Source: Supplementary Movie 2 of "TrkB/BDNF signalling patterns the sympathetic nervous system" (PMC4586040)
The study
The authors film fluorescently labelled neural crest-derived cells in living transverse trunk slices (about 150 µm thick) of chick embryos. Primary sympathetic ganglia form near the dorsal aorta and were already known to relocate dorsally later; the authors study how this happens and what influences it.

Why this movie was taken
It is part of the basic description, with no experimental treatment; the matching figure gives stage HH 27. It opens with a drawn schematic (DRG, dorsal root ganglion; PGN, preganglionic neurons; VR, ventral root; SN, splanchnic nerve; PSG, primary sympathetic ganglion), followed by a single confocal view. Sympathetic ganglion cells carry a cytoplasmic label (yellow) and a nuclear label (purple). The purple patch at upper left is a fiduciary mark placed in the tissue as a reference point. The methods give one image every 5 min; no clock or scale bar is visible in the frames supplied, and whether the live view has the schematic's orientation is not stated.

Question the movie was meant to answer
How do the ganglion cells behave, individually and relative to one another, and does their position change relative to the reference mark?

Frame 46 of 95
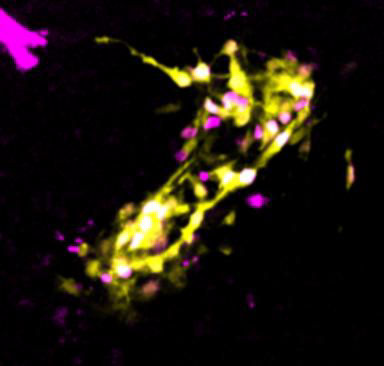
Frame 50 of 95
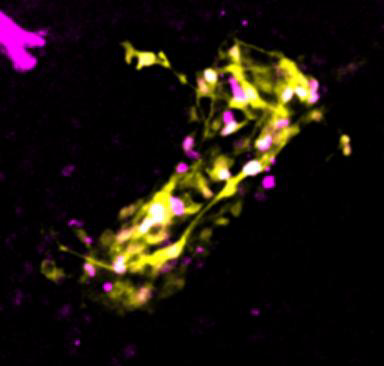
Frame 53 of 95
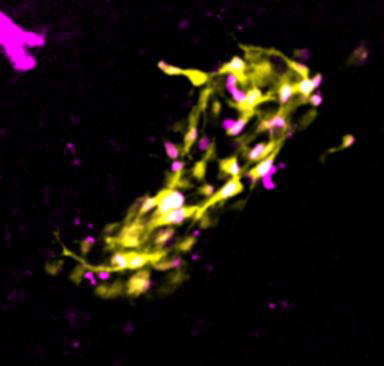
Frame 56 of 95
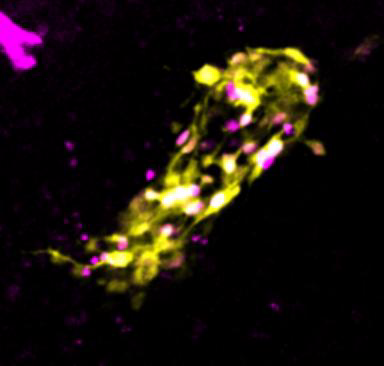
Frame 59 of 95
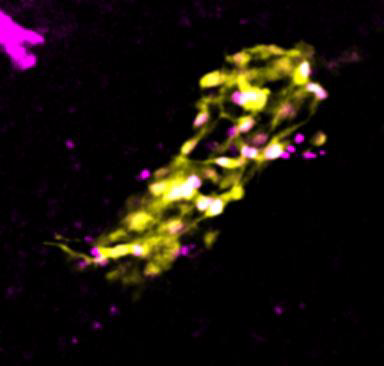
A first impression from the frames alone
Nuclear-label bodies travel together along the flank and linger at the front corner. Seen: a compact nuclear-label body beside the flank gains satellite specks, a scatter of bodies is present by frame 59, and these shift forward together along the edge from 62 to 73. Bodies then stay near the front corner, turning granular. Their path is longer than the advance of neighbouring ganglion cells and faint debris stays still, so drift is a poor explanation. Established: neural crest-derived glial precursors and macrophages can clear dying cells in developing ganglia. Inference: an unlabelled phagocyte may be carrying several corpses along the ganglion surface, which would make an otherwise invisible cell visible.

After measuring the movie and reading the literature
Nuclear fragments travel together beside a moving ganglion
In one film of a chick embryo slice, a handful of bright nuclear bodies with no visible cell around them gather, spread and move forward along a migrating sympathetic ganglion, perhaps carried by an unlabelled scavenger cell, and they reach a stray ganglion cell just as it disappears from view.

What the film cannot show comes first. It has no phagocyte, membrane or death label, and none of the five other movies opened has a nuclear channel. Everything below rests on one group of bodies and one stray cell.

The observation is real. A compact body with nuclear label and no cytoplasmic label appears beside the flank away from the reference mark at frames 45-46, gains satellites from 49, and slides up to the ganglion. It is partly hidden at 55-57. Three to five bodies are spread out at 58-62; one stays behind and the others run forward and merge by 73, then become dim granules at the front corner. Between frames 58 and 73 the group moved 89 pixels, roughly 90 um in 75 minutes. Three of three ganglion nuclei followed throughout moved 6 to 38 pixels, and the ganglion centroid and reference mark moved about 6 and 3.

Do the bodies travel together? One pair could be tested. Its steps correlate at 0.70, higher than all 15 comparison windows from neighbouring ganglion nuclei. But only five of eight forward steps agree in direction, and without three large shared steps the correlation is 0.40. Over eight frames the fastest ganglion window, 36.6 pixels, nearly matches the pair's 37-39. The group's signal also doubles between 58 and 62, so its membership changes.

Fragments that gather, spread and regroup while moving in bursts still fit best with an unseen phagocyte. Chick embryonic macrophages are known to be motile and phagocytic in live films and to hold several nuclear fragments; mouse satellite glia are an alternative kind of carrier. Free fragments moved by ganglion processes remain possible.

A side finding concerns the stray yellow cell. The paper follows it to 2.4 h, frame 55, and says that such cells re-join the cluster. Afterwards it rounds, sits 13-16 pixels outside the edge at 60-62, shrinks from 140 to 83 to 65 pixels, and is gone at 63, with purple bodies one pixel away. That is at least compatible with death or engulfment. Return within one 5 min interval, or loss from the imaged depth, is not excluded. I could not count how often strays vanish.

The paper mentions neither death nor phagocytes in the text, figures or supplement examined. Phagocytic clearance in chick embryos is well known, so only the setting is new. Macrophage-reporter embryos with a death reporter and full stacks would decide it.

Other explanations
1. Glial precursor or other neighbouring cell as carrier, about 15% (inside the 60%). For: satellite glia phagocytose dead neurons in mouse dorsal root ganglia. Against: bursts up to 22 px in 5 min and roaming off the surface; not decisive.
2. Free fragments pushed or dragged by ganglion cell processes or by slice flow, about 20%. For: contact with the flank, one body retained, loose co-stepping between large jumps, and one ganglion window as fast. Against: regrouping after spreading; ganglion and reference mark barely move.
3. Living cells with only the nuclear label moving as a small chain, about 12%. For: many purple-only nuclei exist in this film. Against: specks of a few pixels, merging and splitting within 5 min, late granules.
4. Different nuclei or fragments entering focus in turn, about 8%. For: signal doubling at 58-62 and the 55-58 gap. Against: frame-to-frame continuity and shared large steps over 63-73. This could explain part of the sequence even if carriage explains the rest.
5. Autofluorescent debris: low; spectra not available.

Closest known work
PMC4197536 (opened at passages), nearest: CSF1R-reporter chickens; live films of highly motile, patrolling, phagocytic embryonic macrophages, including association of a zymosan particle with a macrophage; macrophages are spread through the body and gather where cells die. Same: live chick embryonic phagocytes moving and taking up material. Differs: labelled macrophages, vitelline artery and limb, no sympathetic ganglion.
PMC4369834 (opened at passages): yolk-sac-derived chick macrophages with several nuclear fragments of dead cells in limb bud. Same: chick, many fragments in one phagocyte. Differs: fixed tissue, limb.
PMC6987110 (opened at passages): satellite glia clear dead neurons in mouse dorsal root ganglia. Differs: mouse, sensory ganglion, no live carriage. Its source Wu et al. 2009 was not available.
PMC7612538 (abstract only): live tracking of corpse clearance by Drosophila embryo macrophages.
What is left as new: only the setting, a migrating chick sympathetic ganglion, and the question over one published cell. Eight searches found no such film; only openly licensed titles and abstracts were searched.

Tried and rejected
Drift or slice movement as the whole cause: rejected against reference mark, ganglion centroid and 3 full-length nuclear tracks. Repeated or spliced frames in the live sequence: none. Faint yellow outline of a carrier: none, only compression texture; not informative for an unlabelled cell. An automatic list of isolated yellow cells, meant to count how many strays rejoin or vanish, failed: its edge distances were disturbed by the ganglion splitting at the threshold, so no rate of vanishing is given. A continuous track over 45-86 was not obtained. My first draft said that group travel far exceeded ganglion cell movement; this holds for 58-73 but not clearly over 8-frame windows, and is narrowed here.

